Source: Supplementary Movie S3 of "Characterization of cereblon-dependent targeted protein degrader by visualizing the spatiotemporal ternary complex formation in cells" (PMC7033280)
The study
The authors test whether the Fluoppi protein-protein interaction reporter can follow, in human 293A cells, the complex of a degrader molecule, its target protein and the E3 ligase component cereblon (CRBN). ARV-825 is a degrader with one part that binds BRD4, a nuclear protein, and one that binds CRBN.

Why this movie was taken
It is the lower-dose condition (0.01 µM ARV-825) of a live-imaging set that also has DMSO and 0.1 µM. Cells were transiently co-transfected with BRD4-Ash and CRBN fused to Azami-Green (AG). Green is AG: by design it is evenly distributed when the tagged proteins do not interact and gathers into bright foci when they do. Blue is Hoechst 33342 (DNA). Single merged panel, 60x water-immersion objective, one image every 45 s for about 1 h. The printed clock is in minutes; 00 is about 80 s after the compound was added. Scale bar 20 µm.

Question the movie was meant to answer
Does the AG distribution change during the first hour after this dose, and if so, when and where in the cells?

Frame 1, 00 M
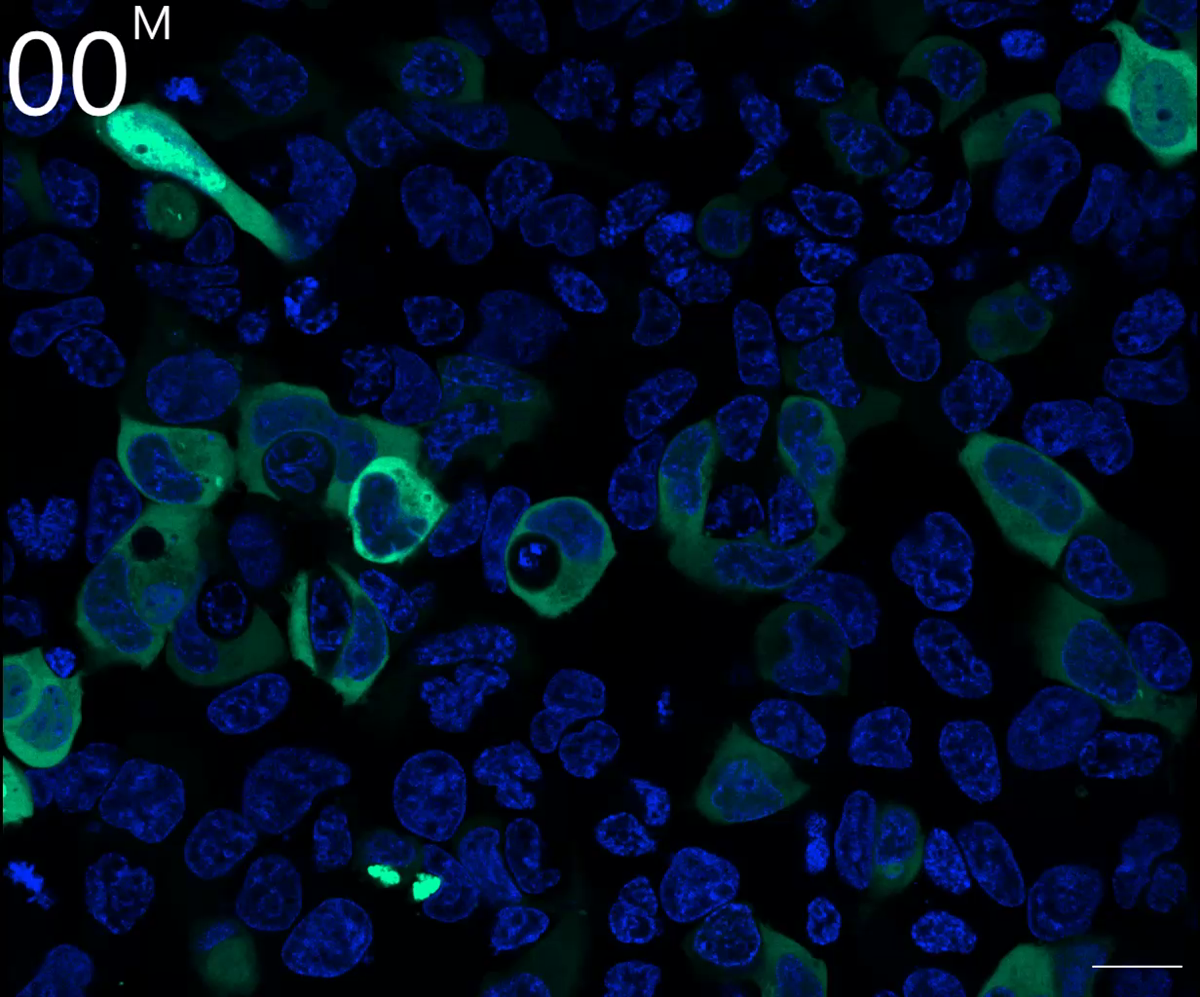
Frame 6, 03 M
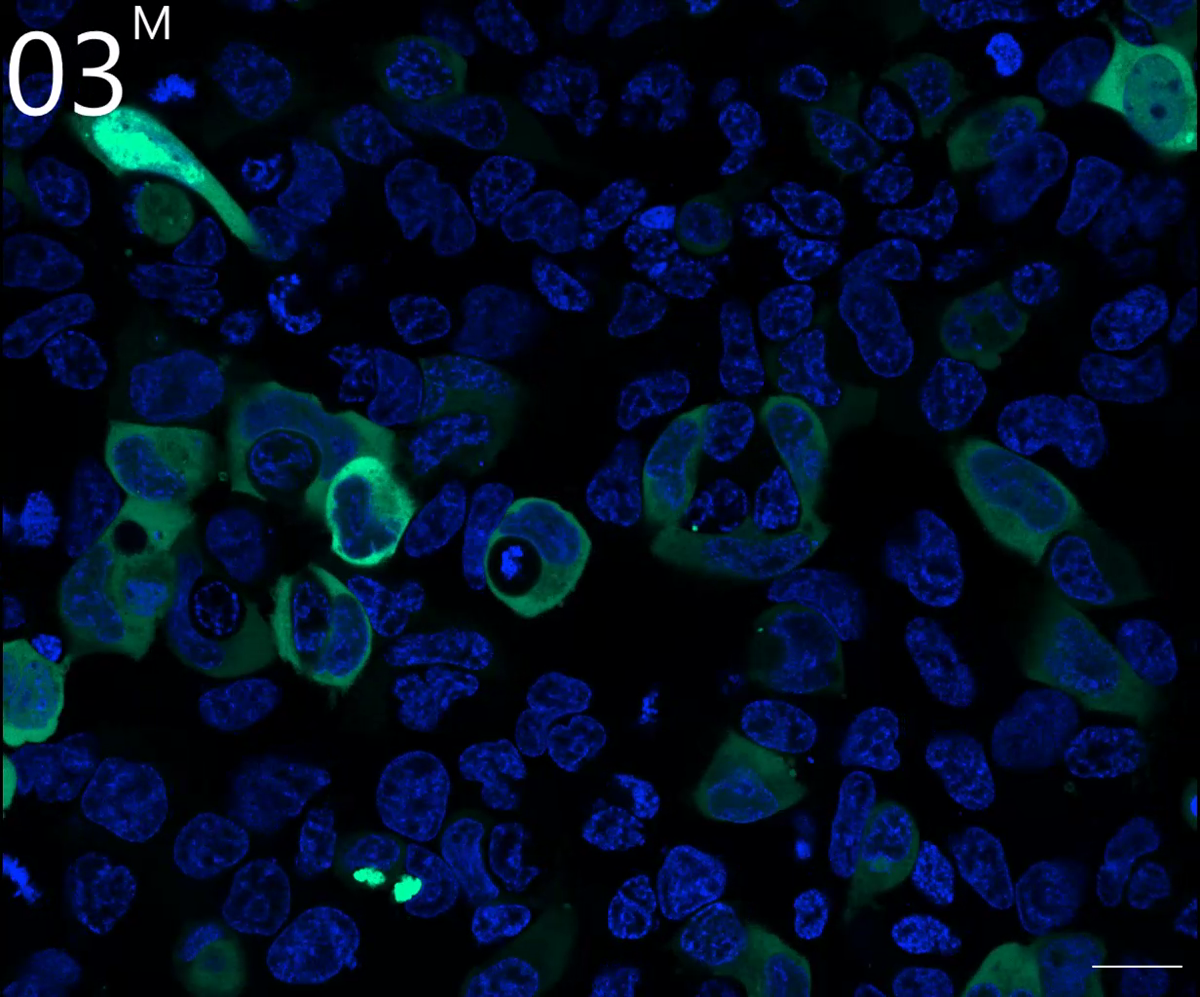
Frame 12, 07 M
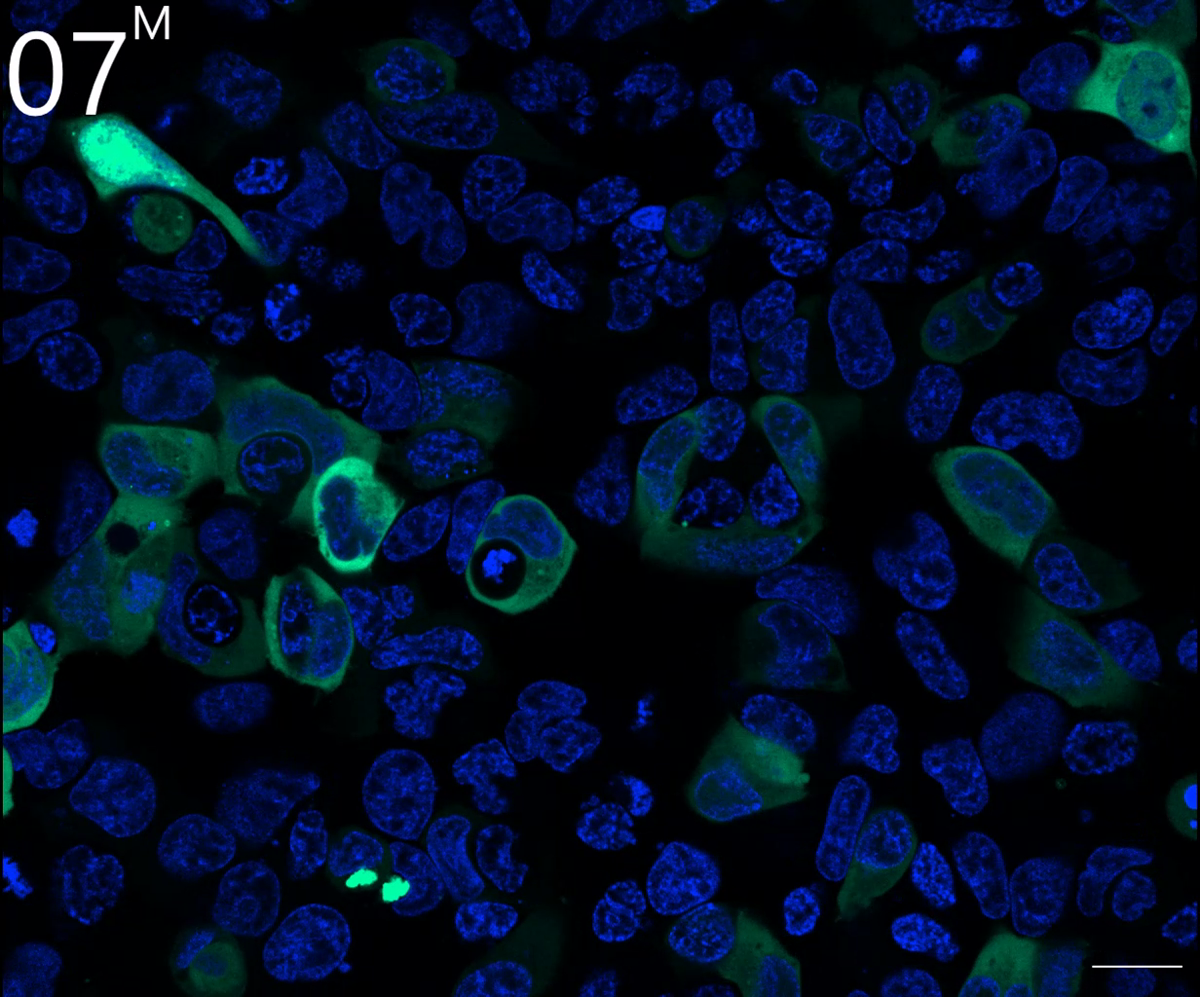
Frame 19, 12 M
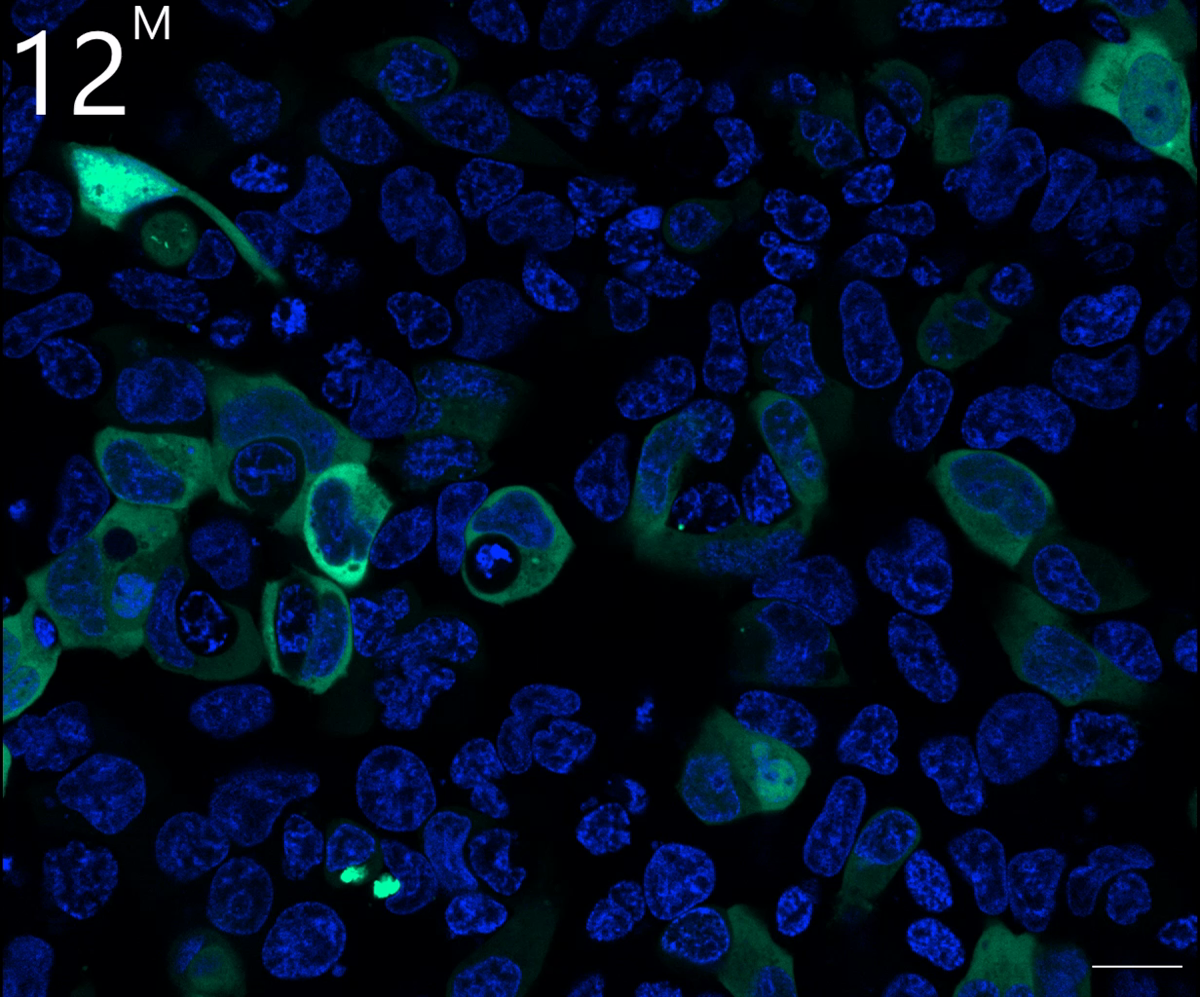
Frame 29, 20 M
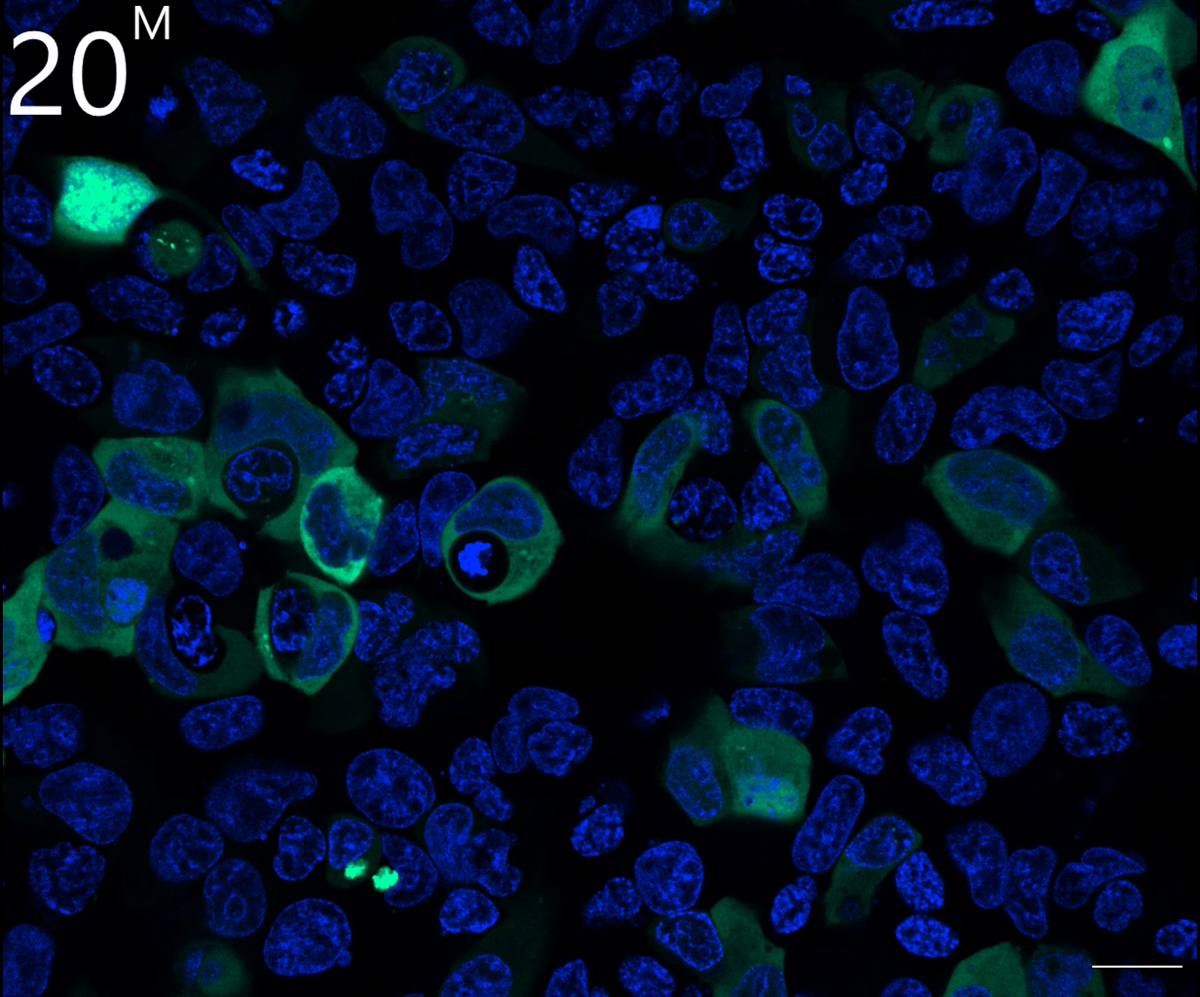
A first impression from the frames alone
Long silent lag, then foci switch on in several separate nuclei within minutes. Seen: no clear nuclear foci until about 30 M, then puncta in the cell beneath the pair and, by 33-35 M, in several unconnected cells, widespread by 42 M. The earlier comparison put the half-response at 5-8 M for 0.1 µM, so a tenfold lower dose slows it roughly five- to eightfold, close to inverse scaling. Inference: focus appearance may report when accumulated bridged pairs cross a percolation or phase threshold, so the reporter is a threshold clock and not a linear readout of ternary complex.

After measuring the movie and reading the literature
Tenfold less degrader delays nuclear foci half an hour
At the low dose of the degrader, nuclear green spots stay near background for about half an hour and then build up in roughly half of the measurable green nuclei, several times later than at a tenfold higher dose; the paper already plots this delay, and the movie cannot show whether a threshold causes it.

The cause of the lag is untested. Showing a threshold clock would need a non-condensing complex reporter, a dose series and z-stacks, and none exists in these movies.

ARV-825 bridges BRD4 and cereblon, and in this reporter bridged pairs gather Azami-Green into spots. The first reader saw a long quiet period at 0.01 µM, then spots in many nuclei.

The quiet period is real. Whole-field nuclear spot counts are flat from 10 to 29 minutes, bend at 30 and reach half-rise at 42.7, against 6.9 minutes at 0.1 µM. Among nuclei not chosen for responding, contrast exceeded 1.5 times baseline in 3 of 23 at 23-29 minutes, 10 of 23 at 34-40 and 9 of 18 at 45-59. DMSO gave 2 of 12, 1 of 12 and 1 of 10; the difference is significant only in the last window (p=0.023; 0.085 before). At 0.1 µM, 11 of 16 had risen by 10-22 minutes.

'Switch on within minutes' is too strong. Of 12 nuclei chosen because they responded, 2 started before 30 minutes, 6 at 33-39 and 4 after 44. Single nuclei fill in over about 3-19 minutes. At 0.1 µM, 9 of 12 started by 8.3 minutes but 3 were later, up to 39.8, so the ranges overlap.

Refocusing does not explain the low-dose rise, since Hoechst texture is steady then. It does sharpen just as foci appear at 0.1 µM, so the exact high-dose onset is uncertain. The dose ratio is about 4-6 by half-rise or per-nucleus onset, and about 8 by onset in the published plot. Two doses cannot establish a scaling law.

My inference is slow build-up of complexes at a dose near the EC50 (13 nM), seen only past a detection or condensation limit. Fluoppi spots are established multivalent droplets, so some threshold is expected by design. A threshold would predict earlier onset in brighter nuclei; none was found, and most correlations had the opposite sign, though the test is weak. The published detector sees the rise at about 20-22 minutes and mine at 30-34, so apparent onset depends on detector and fields. Nuclear entry of AG is uninformative because it also occurs in DMSO.

The paper already plots the delay: Fig. 4b in live cells and Fig. 2a in fixed cells, with text describing a gradual, dose-dependent increase. Only the per-nucleus spread and the untested threshold reading are additional. This is an ordinary, published result.

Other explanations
1. Phase or percolation threshold as the sole clock (about 20%). Needed test, a non-condensing proximity reporter, could not be run. For: contrast flat, then rising. Against: approximate inverse scaling also follows from uptake or simple binding; 12 chosen nuclei start over 18-54 min; a threshold would predict earlier onset in brighter cells, and rho was +0.12 to +0.45 in S3 and -0.09 to +0.39 in S2, all p>0.17, mostly the opposite sign (weak: AG reports CRBN, not BRD4-Ash, and relative contrast is penalised in bright cells).
2. Pure imaging detection limit (about 15%). For: foci start small and dim (cell 9); the published detector sees the rise at about 20-22 min, mine at 30-34 min. Against: 99th-percentile contrast, without spot counting, is also flat to about 30 min, though it too has a noise floor.
3. Refocus or rounding (under 5% for the S3 rise). Hoechst granularity is stable at S3 onset. It may shift the exact S2 onset.
4. Nuclear entry of CRBN-AG as the slow step: nuclear/cytoplasmic ratio rises in S3 but also in DMSO, so not attributable to compound.

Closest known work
Nearest: PMC7033280 (source, opened), which plots the same lag in Figs 2a and 4b. Left as new: only per-nucleus onset spread and counts, and the untested threshold reading.
- PMC5390312 (opened, passages): original Fluoppi paper; spots are liquid droplets from multivalent cross-linking, appearing minutes after rapamycin. Same principle; no dose-dependent lag in the passages read.
- PMC9860496 (opened, passages; abstract): AG/Ash foci as liquid-liquid phase separation; no threshold or lag in the passages returned.
- PMC6884555 (opened, passages): p53/Mdm2 Fluoppi, reversibility and inhibitors; no onset kinetics in the passages returned.
- PMC6319770 (not opened, abstract): slow nuclear incorporation of DNA-binding drugs; bears on the uptake rival.

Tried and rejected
- Tracking: one run crashed and one returned nothing; redone in parts. Track identity is imperfect: cell 18 starts at 18.0 min by one measure and 37.5 by another. Several S2 tracks fitted poorly.
- Field spot counts include a large background (about 130 in both ARV-825 movies before the rise).
- Nuclear entry of AG as an early readout: also occurs in DMSO.
- Later onset in the brightest cells: depends on threshold (S2 cell 8: 9.8, 22.5 or 45.8 min) and on some saturation.
- Synchrony between cells: onsets span 18-54 min.
- Truly constant contrast from time zero: the chosen S3 nuclei began at 1.10 and dipped to 0.95 at 10 min while focus settled.

